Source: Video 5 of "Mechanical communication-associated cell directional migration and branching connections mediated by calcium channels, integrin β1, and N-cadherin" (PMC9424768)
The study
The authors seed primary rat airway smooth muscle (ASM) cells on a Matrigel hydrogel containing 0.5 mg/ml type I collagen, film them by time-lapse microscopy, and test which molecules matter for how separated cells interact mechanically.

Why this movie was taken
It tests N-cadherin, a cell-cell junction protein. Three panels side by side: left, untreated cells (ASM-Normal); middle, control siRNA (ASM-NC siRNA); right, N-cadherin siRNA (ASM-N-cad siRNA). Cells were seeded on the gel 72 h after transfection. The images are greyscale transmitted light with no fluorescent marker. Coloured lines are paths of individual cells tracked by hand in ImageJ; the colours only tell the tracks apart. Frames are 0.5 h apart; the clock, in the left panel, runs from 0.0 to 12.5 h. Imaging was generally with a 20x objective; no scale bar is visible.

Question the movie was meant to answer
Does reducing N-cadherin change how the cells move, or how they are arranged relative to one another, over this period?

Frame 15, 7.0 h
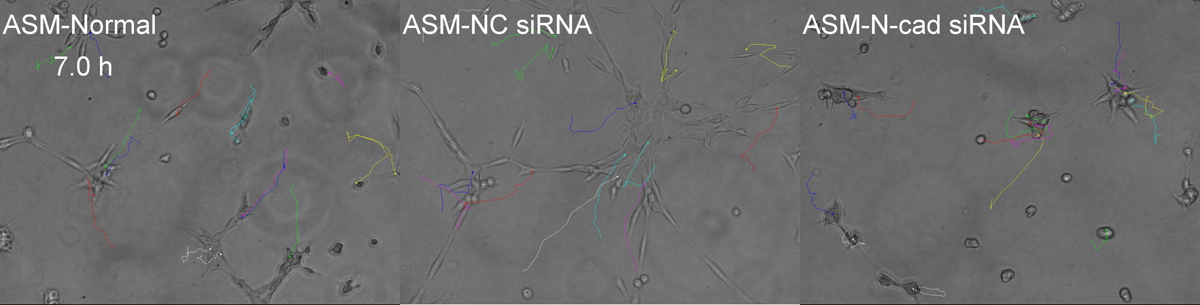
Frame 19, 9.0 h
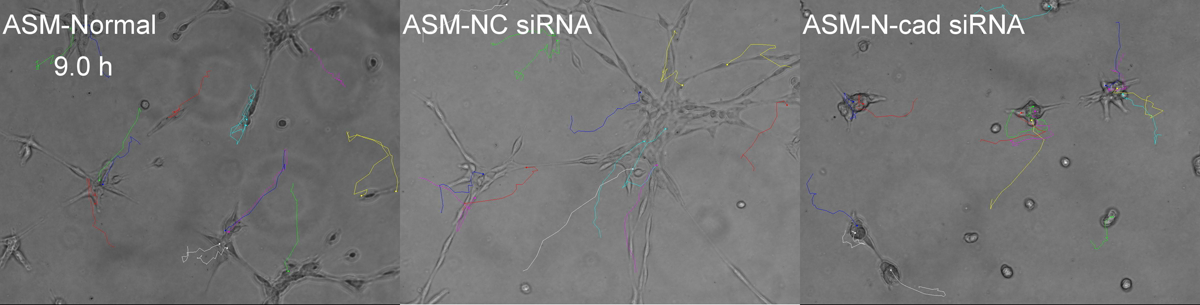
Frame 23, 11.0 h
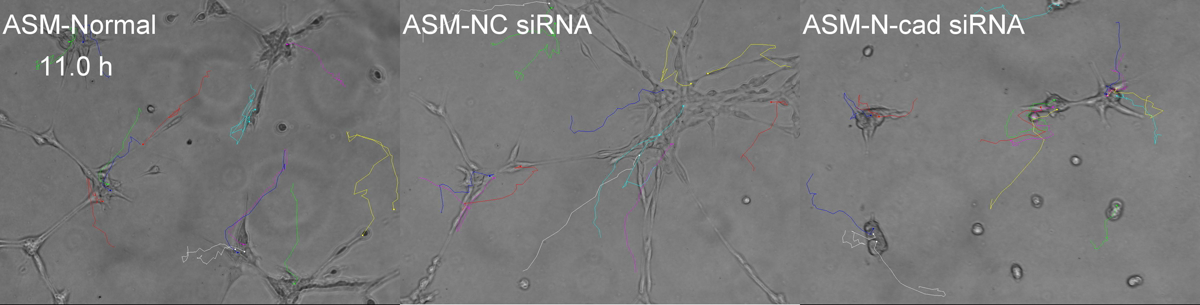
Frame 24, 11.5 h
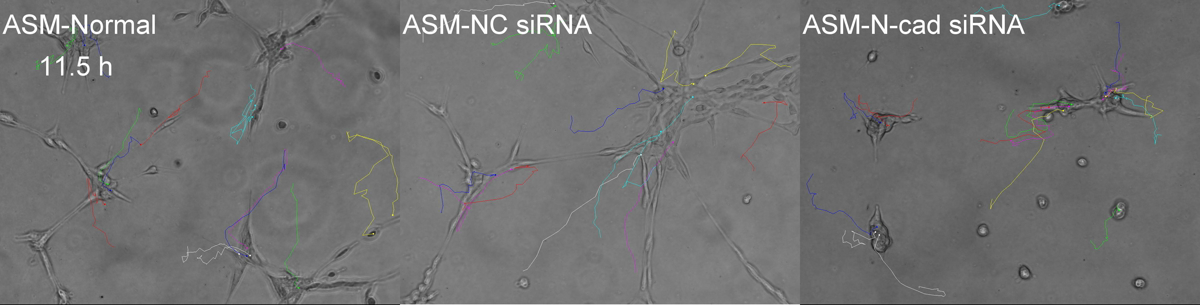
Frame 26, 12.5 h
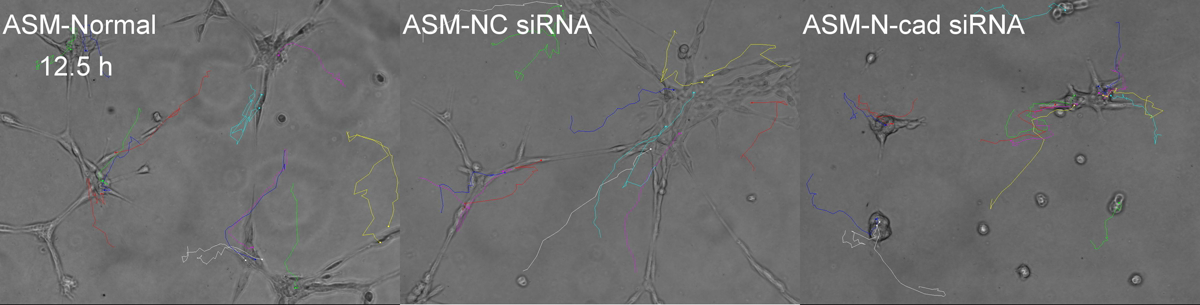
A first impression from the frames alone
A long strand seems to part from the hub yet neither end recoils. Seen: the thin segment between the hub's spindle cells and the outer strand fades, and from about 10.5 h a gap with no clear process lies between them. Both ends stay straight, coaxial and facing each other to 12.5 h, and the gap opens only slowly. Established: a tensed cell-only cord should shorten quickly when cut. Inference: an aligned collagen track or grip along the gel may hold the line of tension after cell continuity is lost, making mechanical connection outlast cell contact. A process too thin or out of focus to see is the main alternative. The earlier notes read this strand simply as persisting.

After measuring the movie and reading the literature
Strand loses visible link near dividing cell
In one strand of muscle cells the visible link to the hub is lost around the time a cell in it divides, but the camera misses such thin links at other times and both ends do back away slowly, so a lasting mechanical connection across the gap is not shown.

In the control-siRNA panel a long strand of smooth muscle cells points at a spindle cell on the hub's rim. The first reader saw the link fade, a gap from 10.5 h and no recoil, and proposed that a collagen track keeps tension after cells part. The tests that would decide this (matrix or membrane label, z-stack, cutting) cannot be run on this movie.

A stretch with no detectable process is there, in one strand: 0 px at 9.5 h, 12 px at 10.5 h, 23 px at 11.5 h, 15 px at 12.0 h, 22 px at 12.5 h. It does not open steadily. It is also close to the detection limit. The same threshold reports a false 14.5-px gap at 9.0 h, where a faint thread is visible, and at 11.5 h averaging along the gap gives a line stronger than all 18 side bands, though nothing at 10.5 and 11.0 h. Similar weak stretches exist at 6.5-8.5 h, before a thread spans them. A true break is therefore likely but not proved.

A cell of this strand rounds at 10.0 h, is a doublet at 10.5 h, and elongated cells fill the strand soon after, while its thin straight process stays in place. A mitotic retraction fibre would look like this (PMC7614879), but that identity is inferred. Nor does division generally part strands: I saw parting after 2 of 5 divisions in or beside strands, in this panel and in Video1's gel panel. The Video1 case, where a strand parts beside a rounding cell and a faint line returns within about 1.5 h, is the only repeat among 4 other movies opened; one of those was not viewed and two only coarsely.

The ends do move. Relative to the nearest loose cell, the spindle withdraws hubward and the thread tip outward at about 6-7 um/h each, and both shift sideways together. This uses one reference cell, and 30-min frames cannot follow fast recoil. Cells that grip a gel can stay straight with or without tension across a gap; the no-recoil argument assumes a free cord.

The paper reports speed and branch length, never parting or division; its Fig 4B control is another field. Lasting collagen bundles between contracting cells are known (PMC5635002), so matrix coupling is possible, but nothing here tests it. I judge this ordinary strand remodelling near the detection limit, of low interest.

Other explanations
1. Process still continuous but too thin or out of focus: about 0.3, and it can overlap with the best explanation. For: frame 24 line above all side bands; false gap of 14.5 px at frame 19; weak but detectable stretches at frames 15, 17, 18. Against: nothing above background at frames 22-23; frames 24 and 26 gaps exceed the false gap.

2. Aligned collagen track carries tension across the gap (reader's inference): about 0.07. For: contracting cells can leave permanent collagen bundles (PMC5635002); ends stay roughly on one line. The faint line at frame 24 could also be matrix. Against: ends move apart relative to a nearby loose cell; no line at frames 22-23; collagen and force are not imaged; grip on the gel is enough.

3. Artefact of stage drift, focus or repeated frames: about 0.03. Brightness jumps between frames, but the bridge stays detectable in 11 of 11 frames. Whole-frame registration failed and does not exclude drift; loose cells move in different directions, unlike pure stage drift.

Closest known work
Nearest, opened (passages): PMC7614879. Rounded mitotic cells stay tied to the substrate by retraction fibres and daughters respread along them. Same: a thin process kept through rounding, then refilling of the line. Differs: MCF10A cells, no strand or contracting gel. Left as new: only the setting (a muscle cell strand on a soft gel), in which the process is not shown to be a retraction fibre.
PMC5635002 (opened, passages): collagen bundles between contracting cells persist after cytochalasin D. Same: a lasting matrix track between separated cells is plausible. Differs: pure collagen, reflection imaging, cancer cells; here there is no collagen signal.
PMC9424768 (source, opened): same cells and gel, event not mentioned.
PMC11118126 (opened by word search): same assay; passages returned do not mention strand parting.
PMC6472805, PMC11244807, PMC4910015: search openings only, not opened.

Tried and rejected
Whole-frame registration returned exactly zero because fixed pattern and overlays dominate; loose cells were used instead. The outer-strand axis fit hit its slope limit and was not used for angles. Wide thread search jumped to the red track and blurred disc, and the narrow one began on wrong features in some rows; tip positions come from a check. Left-side null bands were inflated by neighbouring cells in frames 14-19, 25 and 26. A column scan of the Video1 strand used the wrong line; only that call's pictures were used. Division as the cause of the gap was my first leading account; the 2-of-5 count and the earlier weak stretches led me to narrow it.

